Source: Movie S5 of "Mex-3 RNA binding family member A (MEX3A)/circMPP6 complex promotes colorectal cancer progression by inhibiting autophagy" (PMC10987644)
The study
The authors examine the RNA-binding protein MEX3A in human colorectal cancer cells, including whether it undergoes liquid-liquid phase separation and what part its predicted intrinsically disordered regions (IDRs) play. They compare EGFP-tagged full-length MEX3A, an IDRs construct, and a construct with the IDRs deleted (IDRs△).

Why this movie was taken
It is one of six fluorescence recovery after photobleaching (FRAP) movies, covering the three constructs in two cell lines. This one shows a single cytoplasmic punctum of EGFP-MEX3A-IDRs△ in a live DLD-1 cell. Green is EGFP, so it reports the tagged protein; there is no other marker. Single panel, 400 by 400 pixels, Zeiss LSM880 confocal with fast Airyscan. By the methods, bleaching used the 488 nm laser at 90% power for 30 s, then fluorescence was tracked for 6 min at 0.5 s intervals. No clock or scale bar is visible in the two frames seen; whether bleaching itself is included is not stated.

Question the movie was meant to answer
How does the EGFP signal of the punctum behave over time around and after photobleaching?

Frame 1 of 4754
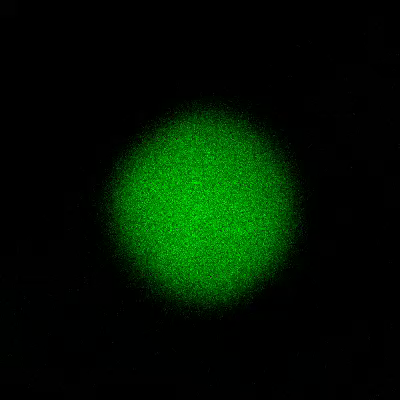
In this DLD-1 colorectal cancer cell, EGFP-MEX3A-IDRs△ is concentrated in one cytoplasmic punctum, even though the construct lacks the predicted disordered regions. MEX3A is known from other work to bind RNA through two KH domains and to carry a RING-type ubiquitin ligase domain. Disordered regions often supply the weak, multivalent contacts that keep a condensate fluid. Without them, the protein could still gather through folded domains and shared RNA, join granules built by other proteins, or aggregate.

FRAP will test which kind of assembly this is. Bleaching destroys EGFP fluorescence without necessarily removing the protein, so signal returns only if unbleached molecules move in, either from an unbleached part of the punctum or from the surrounding cytoplasm. Fast return would mean mobile protein; little return would mean tightly held protein or too small a supply.

At this moment the punctum appears unbleached: EGFP fills it with no dark hole, strongest centrally and fading toward the edge, as expected for a rounded body blurred by optics. The fine speckle is probably detector noise rather than substructure. The surrounding cytoplasm is nearly dark, so the free pool is probably sparse, though display scaling could hide it. Roundness fits a droplet but cannot prove fluidity.

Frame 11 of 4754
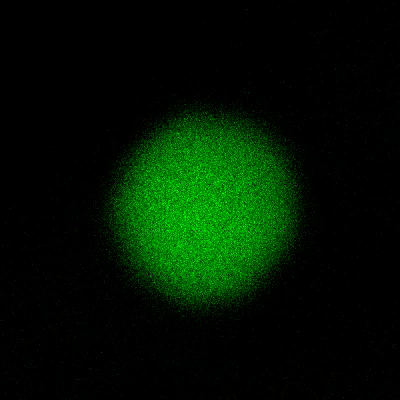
The punctum holds its EGFP-MEX3A-IDRs△ essentially unchanged over this short interval. It has the same rounded outline, bright interior and soft edge, with no bleached hole and no clear overall loss of signal. The slight offset of its edge is most simply explained by the punctum drifting a little in the cytoplasm or focal plane, not by protein leaving one side.

This gives a brief baseline: imaging light alone is not visibly depleting the fluorophore, so a later sharp drop could be credited to the bleach pulse. The steady signal does not show that the protein is immobile. Molecules could be entering and leaving at equal rates, and with every copy still fluorescent that exchange would be invisible. The fine speckle has rearranged with no feature persisting, which supports the earlier reading that it is detector noise and not substructure within the assembly.

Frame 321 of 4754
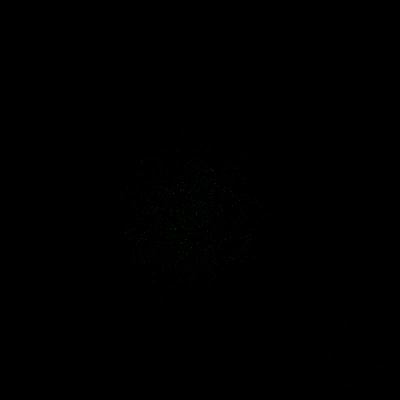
The punctum has been bleached almost completely and has already begun, very faintly, to refill. The loss is abrupt: the body is still bright at frame 11 and dark by frame 17, so the pulse has destroyed EGFP on nearly every MEX3A-IDRs△ molecule in view; the pulse itself is not played out in the frames. For the next few dozen frames nothing clearly rises above the display's dark level. Faint fluorescence then builds steadily within the old rounded footprint, strongest centrally, and reaches about 1% of the starting displayed brightness here. The trace is therefore mostly fluorescence regained since the pulse, not leftover signal or compression residue, and its return in place argues that the assembly neither moved away nor dissolved.

The darkening spans the whole punctum, leaving no bright region to refill a bleached spot by internal mixing. Recovery should therefore depend mainly on unbleached protein entering from the cytoplasm, although some EGFP can also return from a reversible dark state. The very faint haze beside the punctum before the pulse is gone too, so nearby cytoplasmic protein was probably bleached as well, unless the haze was partly scattered light or a video artefact. Low recovery would then mean slow exchange, limited supply or both, and would not by itself prove a solid interior.

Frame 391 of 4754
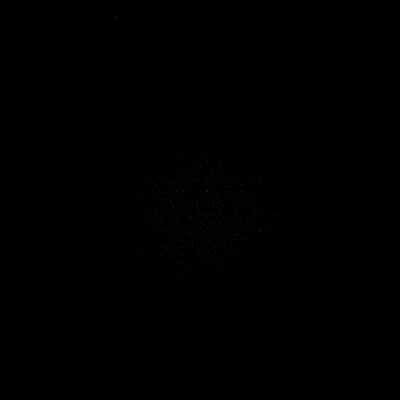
The punctum continues to regain EGFP-MEX3A-IDRs△ fluorescence: its signal rises by almost half over these seventy movie frames, yet is still only a little over 1% of the unbleached displayed brightness. The whole body also shifts by under a tenth of its diameter, so the brightening on the side it moves toward is partly displacement.

The likeliest source is a few unbleached molecules arriving from the cytoplasm and binding in the punctum, which would mean that some sites still exchange without the IDRs. Some EGFP can also return spontaneously from a reversible dark state, and a small focus shift could add signal, so this rise alone does not prove exchange. The punctum shows no clear rim-to-centre filling, but the signal is too weak and blurred to tell whether entry or internal mixing sets the pace.

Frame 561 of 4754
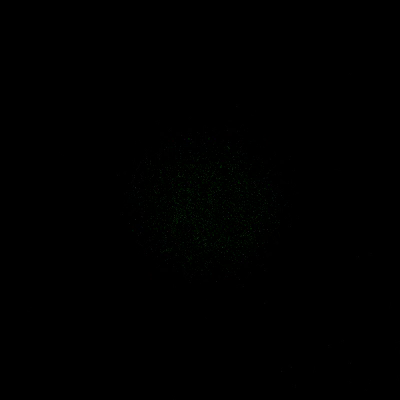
The punctum continues to regain EGFP-MEX3A-IDRs△ signal, but only slightly. The faint fluorescence is denser through its interior than before, within much the same rounded footprint, yet still far below the unbleached level. The continued gain is best explained by a slow trickle of unbleached protein binding in the punctum, probably as bleached copies leave and free sites.

The two steps so far weaken the idea of a single quick return of EGFP from a reversible dark state, which in other work is often largely over within seconds. They do not exclude a slower photophysical component or a small focus change, especially as movie frames cannot be converted securely to seconds here.

The new signal is scattered through the interior with no bright rim, so entering molecules are not visibly trapped at the surface. Light from above and below the focal plane could hide such a rim, so internal mixing remains unresolved.

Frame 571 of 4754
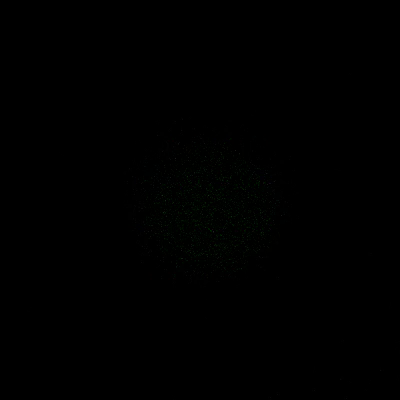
The punctum shows no clear further recovery over this very short interval. Its faint EGFP-MEX3A-IDRs△ signal differs from before only by reshuffled speckle, as expected when few photons are detected. Any exchange with the cytoplasm is therefore too slow, or supplied by too few unbleached molecules, to show over ten movie frames. This does not undo the gains noted earlier, which were many times larger than the flicker; at that slow pace, ten frames should add only about as much signal as the flicker hides.

The weak fluorescence still fills a rounded area matching the old punctum, with no bright rim and no detectable halo in the cytoplasm. That supports an assembly that survived bleaching and still holds fluorescent protein throughout, rather than one that dissolved. The frames cannot tell whether these molecules are newly arrived, escaped bleaching, or regained fluorescence from a dark state.

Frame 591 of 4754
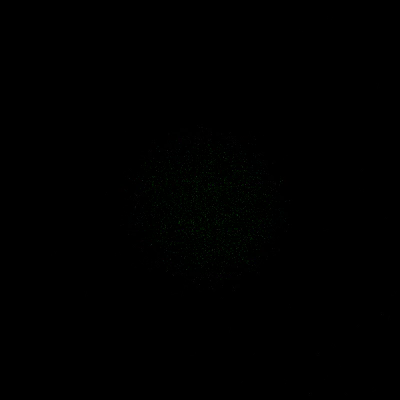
The punctum shows no resolvable further recovery of EGFP-MEX3A-IDRs△ across these twenty movie frames. Its faint fluorescence still fills the same rounded area, far below the unbleached level, and frame-to-frame flicker is as large as any difference across the interval.

This does not show that entry has stopped. At the pace of the preceding gain, the punctum should add only about 5% to its faint signal in so short a time, close to the size of the flicker. The signal is not visibly fading either, so repeated imaging is not eroding this small fluorescent pool faster than it can be replaced. With the cytoplasm still too dark to show a supply, tight binding cannot be separated from a shortage of unbleached protein.

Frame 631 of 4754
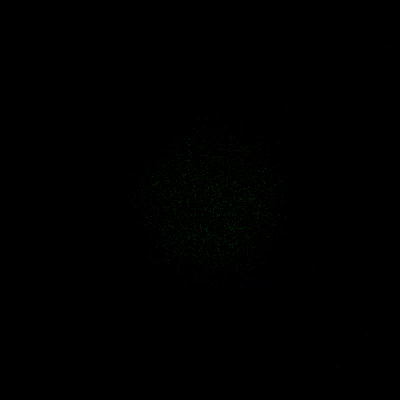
The punctum is still regaining EGFP-MEX3A-IDRs△ at about the same slow pace. Its faint signal rises by just under a tenth over these forty movie frames, too little to trust in single flickering frames but in line with the gain since the pulse, and it reaches only about 2.5% of the unbleached displayed brightness.

The small gains noted soon after bleaching therefore look like the start of a slow refill rather than a separate quick component that has finished. A steady climb fits unbleached molecules arriving and binding a few at a time; a dark-state return of EGFP, usually over within seconds in other work, fits it less well. Most bleached copies probably remain in the punctum, perhaps held by KH-domain binding to RNA or by aggregation, but depletion of unbleached protein in the dark cytoplasm would slow the refill just as well. Only comparison with the other constructs, bleached in the same way, could show whether losing the IDRs is responsible.

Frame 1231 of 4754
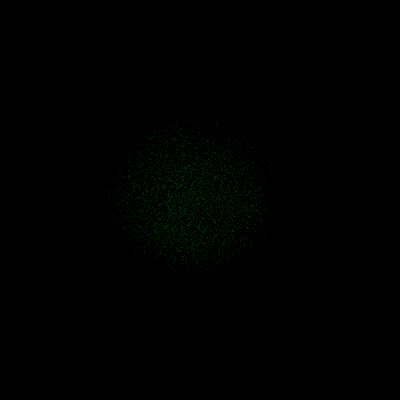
The punctum is slowly and steadily regaining fluorescent EGFP-MEX3A-IDRs△: its interior signal more than doubles across these six hundred movie frames, far beyond flicker, though it reaches only about 6% of the unbleached displayed brightness.

A gradual, sustained gain fits unbleached protein arriving from the cytoplasm and replacing bleached copies, so at least some binding sites probably turn over without the IDRs. A fast dark-state return of EGFP now explains less of the rise. The whole punctum also drifts, with one abrupt hop of about a tenth of its diameter near frame 970. The hop brings no jump in brightness, so it is more likely a jolt of the cell, stage or image than a change in the assembly, and the recovery does not depend on it.

The gain appears throughout the rounded body, with no bright rim advancing inward. That fits arriving molecules spreading inside faster than they are supplied, but out-of-focus light prevents a firm conclusion. Slow release and a sparse cytoplasmic pool remain equally able to set the pace.

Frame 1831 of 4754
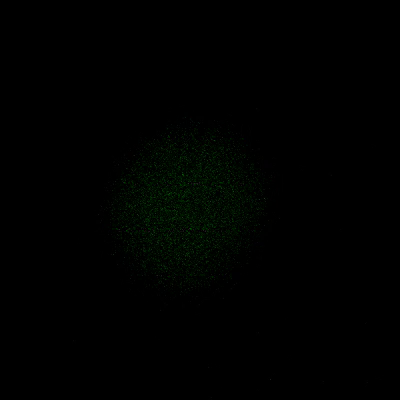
The punctum keeps regaining EGFP-MEX3A-IDRs△ fluorescence slowly, its interior rising from about 6% to about 9% of the unbleached displayed brightness over these six hundred movie frames. There is no sudden step in brightness, so a continuing trickle of unbleached protein into the assembly remains the likeliest source, though a gradual focus change could contribute.

The whole body also drifts, carrying its signal with it, so local brightening on the side it moves toward is mostly displacement rather than new protein binding there. Its fluorescent area becomes slightly broader, mostly within a few dozen frames near frame 1400 and without a matching gain in brightness. That suggests a small focus shift or an image-encoding change more than growth, and no fusion is seen.

The signal remains spread through the interior without a bright rim. That the punctum moves as one coherent body shows it persists as an assembly, but says nothing about whether its inside is liquid or solid.

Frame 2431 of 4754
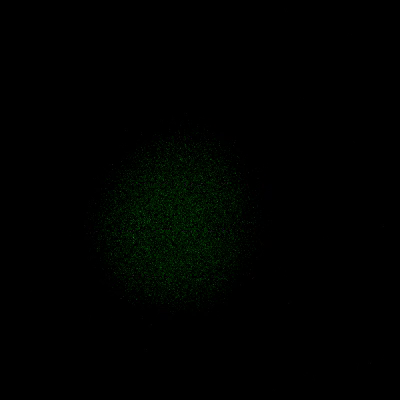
The punctum goes on gaining fluorescent EGFP-MEX3A-IDRs△ at about the same slow pace as before, rising by about a third over these six hundred movie frames, to roughly 12% of the unbleached displayed brightness about halfway through the movie. A refill that has hardly slowed by now fits a continuing supply of unbleached, already mature protein. New synthesis probably adds little, because fluorescent proteins in other work need from a few minutes to tens of minutes to become bright after translation [PMC5802385], and FRAP tracking lasted only about six.

The punctum also wanders through the cytoplasm with a net shift of a little over a tenth of its diameter, keeping its rounded form. Its leading and trailing sides brighten and dim mainly because the body moves, so they do not mark where protein enters. This motion could come from cytoplasmic stirring, cell movement or stage drift, and any accompanying focus change could account for part of the gain.

With no bright rim and no visible cytoplasmic pool, slow unbinding and limited supply remain unseparated.

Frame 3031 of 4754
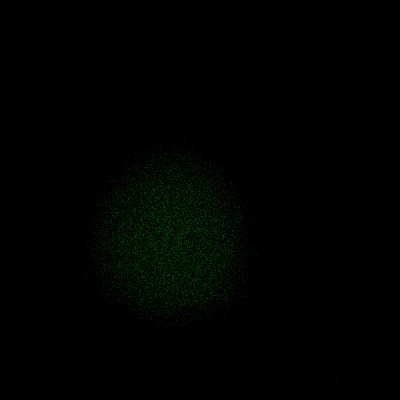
The punctum is still gaining fluorescent EGFP-MEX3A-IDRs△, but more slowly: its signal rises by about 15% over these six hundred movie frames, clearly beyond flicker, to about 13% of the unbleached displayed brightness. Net refilling has dropped to roughly two thirds of its earlier pace, perhaps because a limited exchanging fraction is filling up or the unbleached supply is running down. Mild bleaching by continued imaging could also offset new arrivals.

The whole punctum meanwhile drifts by about a tenth of its diameter, keeping its rounded form. Signal rises ahead of it and falls behind it because the body moves, so this is not directional protein entry. A measuring region left at the starting position would miss the gain and even record a slight loss. The coherent drift again shows a persistent assembly, but does not reveal whether protein mixes inside it.

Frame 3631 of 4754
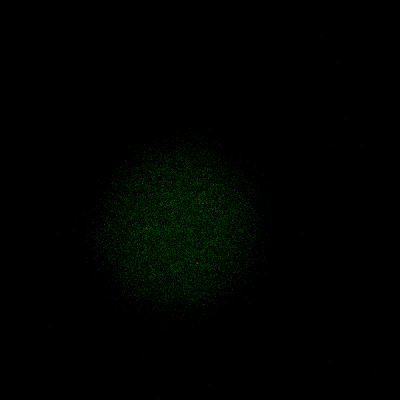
The punctum gains a last small share of fluorescent EGFP-MEX3A-IDRs△ and then levels off. Its signal rises by about a tenth over these six hundred movie frames, mostly in the first few hundred, then holds near 15% of the unbleached displayed brightness. Net refilling has thus slowed to near a plateau. Most of the original protein is probably either retained as bleached, invisible copies or being replaced too slowly to register. A depleted cytoplasmic supply, or arrivals cancelled by mild imaging bleaching, would look the same.

The plateau does not mean that exchange has stopped: fluorescent and bleached copies could still swap at equal rates without changing the total.

The punctum also wanders, ending slightly displaced with its rounded outline intact, so the opposite changes at its two margins reflect movement. The fluorescence stays spread through the interior without a rim or lasting subregion, leaving internal mixing unresolved.

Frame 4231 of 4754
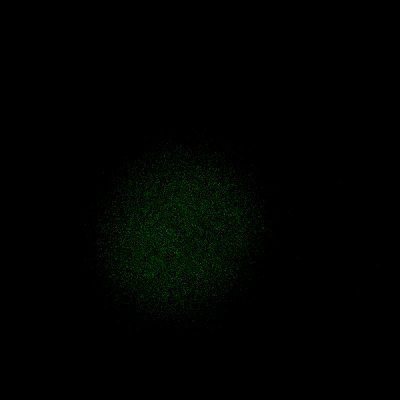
The punctum stays at its low plateau: EGFP-MEX3A-IDRs△ fluorescence shows no net gain or loss beyond flicker over these six hundred movie frames, and it remains near 15% of the unbleached displayed brightness. With the signal now flat for longer than the last clear rise took, a slow refill that would eventually restore the punctum looks less likely. More probably, the small share of protein able to exchange has already done so while the rest stays bound as bleached copies, or the cytoplasm has few unbleached molecules left to offer. The second explanation remains serious because a long pulse over the whole punctum can bleach much of a sparse, mobile pool.

The rounded body wanders back and forth and ends slightly displaced, so opposite changes at its margins come from movement. The denser patch on one side of the interior now was not there consistently before, so it is not evidence of local binding or of a distinct subregion.

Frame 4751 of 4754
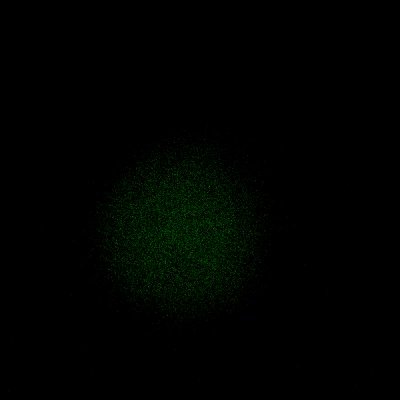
The punctum ends the movie close to its low plateau, with at most a slight late rise in EGFP-MEX3A-IDRs△ of several percent, little more than the slow fluctuations already seen, leaving it near 16% of the unbleached displayed brightness. The denser patch on one side has gone and signal again spreads through the interior, which supports reading that patch as fluctuation rather than a distinct subregion. The rounded body only shifts slightly.

Over the whole movie, the punctum lost nearly all its fluorescence at once, regained a little slowly and steadily, then nearly levelled off far below its starting brightness. It therefore survives as an assembly without the IDRs but replaces little of its bleached protein. Tight retention, perhaps through RNA binding or aggregation, would explain this, but so would a cytoplasmic pool that was sparse or depleted by the long pulse. One punctum cannot separate these, nor show that IDR loss is the cause; that needs matched full-length controls and a measure of the unbleached protein left in the cell.

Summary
EGFP-MEX3A-IDRs△ gathers in a rounded cytoplasmic punctum, so the predicted disordered regions are not needed for the protein to be in such an assembly. Folded domains, shared RNA, other granule proteins or aggregation could hold it there.

The signal is steady from frame 1 to 11. By frame 17 bleaching has removed nearly all of it across the whole punctum, leaving no bright protein inside to redistribute. Faint fluorescence starts to return in the same body within a few dozen frames. In displayed brightness the interior reaches about 1% of its start at frame 321, 2.5% at 631, 6% at 1231 and 12% at 2431, a slow, nearly steady climb. The gain then slows, and from about frame 3250 the signal is almost level, ending near 16%. If the frames evenly span the stated six minutes, levelling off comes after about four; that timing is an estimate.

Slow entry of unbleached cytoplasmic protein best explains the rise. Tight retention of bleached copies, a sparse or depleted supply, or both could set the low plateau. The punctum drifts but stays coherent.

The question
The punctum's EGFP signal is stable before bleaching, collapses almost completely, recovers slowly and only partly, then nearly levels off well below its starting brightness. Frames 1 and 11 show the baseline, 17 the loss, 65–2431 the steady gain, 2431–3250 the slowing, and 3250–4751 the near-plateau.

The movie answers the descriptive question clearly, but only partly in quantity: a half-time or mobile fraction would need true timing, linear intensities, tracking of the drifting body and correction for imaging bleaching. It does not show whether the assembly is solid; in other work, bleaching a whole structure could not distinguish phase separation from binding to clustered sites [PMC9758202].

Companion movies help on the IDRs. Over a similar number of frames, by total displayed signal, full-length MEX3A regained a little over half (DLD-1 and SW480), the IDRs construct in DLD-1 nearly nine tenths, IDRs△ in SW480 about 4%, and this punctum about 12%. The full-length puncta were also bleached to darkness with almost no visible cytoplasmic signal, so such bleaching alone need not prevent recovery. This fits slower exchange when the IDRs are lost, but each movie shows one punctum and none measures the unbleached supply.

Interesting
Signal returns throughout the punctum, brightest centrally, without a bright rim. Internal mixing may be faster than entry, or out-of-focus light may hide a rim. The pattern is fairly clear, its cause uncertain. Bleaching half a punctum would test internal mixing separately from cytoplasmic exchange.

Recovery climbs steadily for about half the movie, then nearly stops far below the start. This could mean a minor exchangeable fraction beside a retained one, an exhausted supply, or protein crosslinked by the intense pulse. A very faint haze beside the punctum disappears with the pulse and does not visibly return, which hints at a depleted supply, though scattered light or compression could mimic it. I am confident of the near-plateau, not of the reason. Shorter pulses, a second bleach, measurement of the cytoplasmic pool, and KH-domain RNA-binding mutants would help; fixed-cell controls would estimate photophysical return.

The punctum wanders after bleaching, hops abruptly by about a tenth of its diameter near frame 970, and is clearly displaced by frame 3031 and partly back by 4751, while staying rounded. It may be loosely tethered, or the cell, stage or focus may have moved; the sudden hop favours a jolt, but I cannot choose for the slower drift. Tracking it beside neighbouring puncta and a fixed reference, in volumes, with and without microtubule disruption, would separate these.

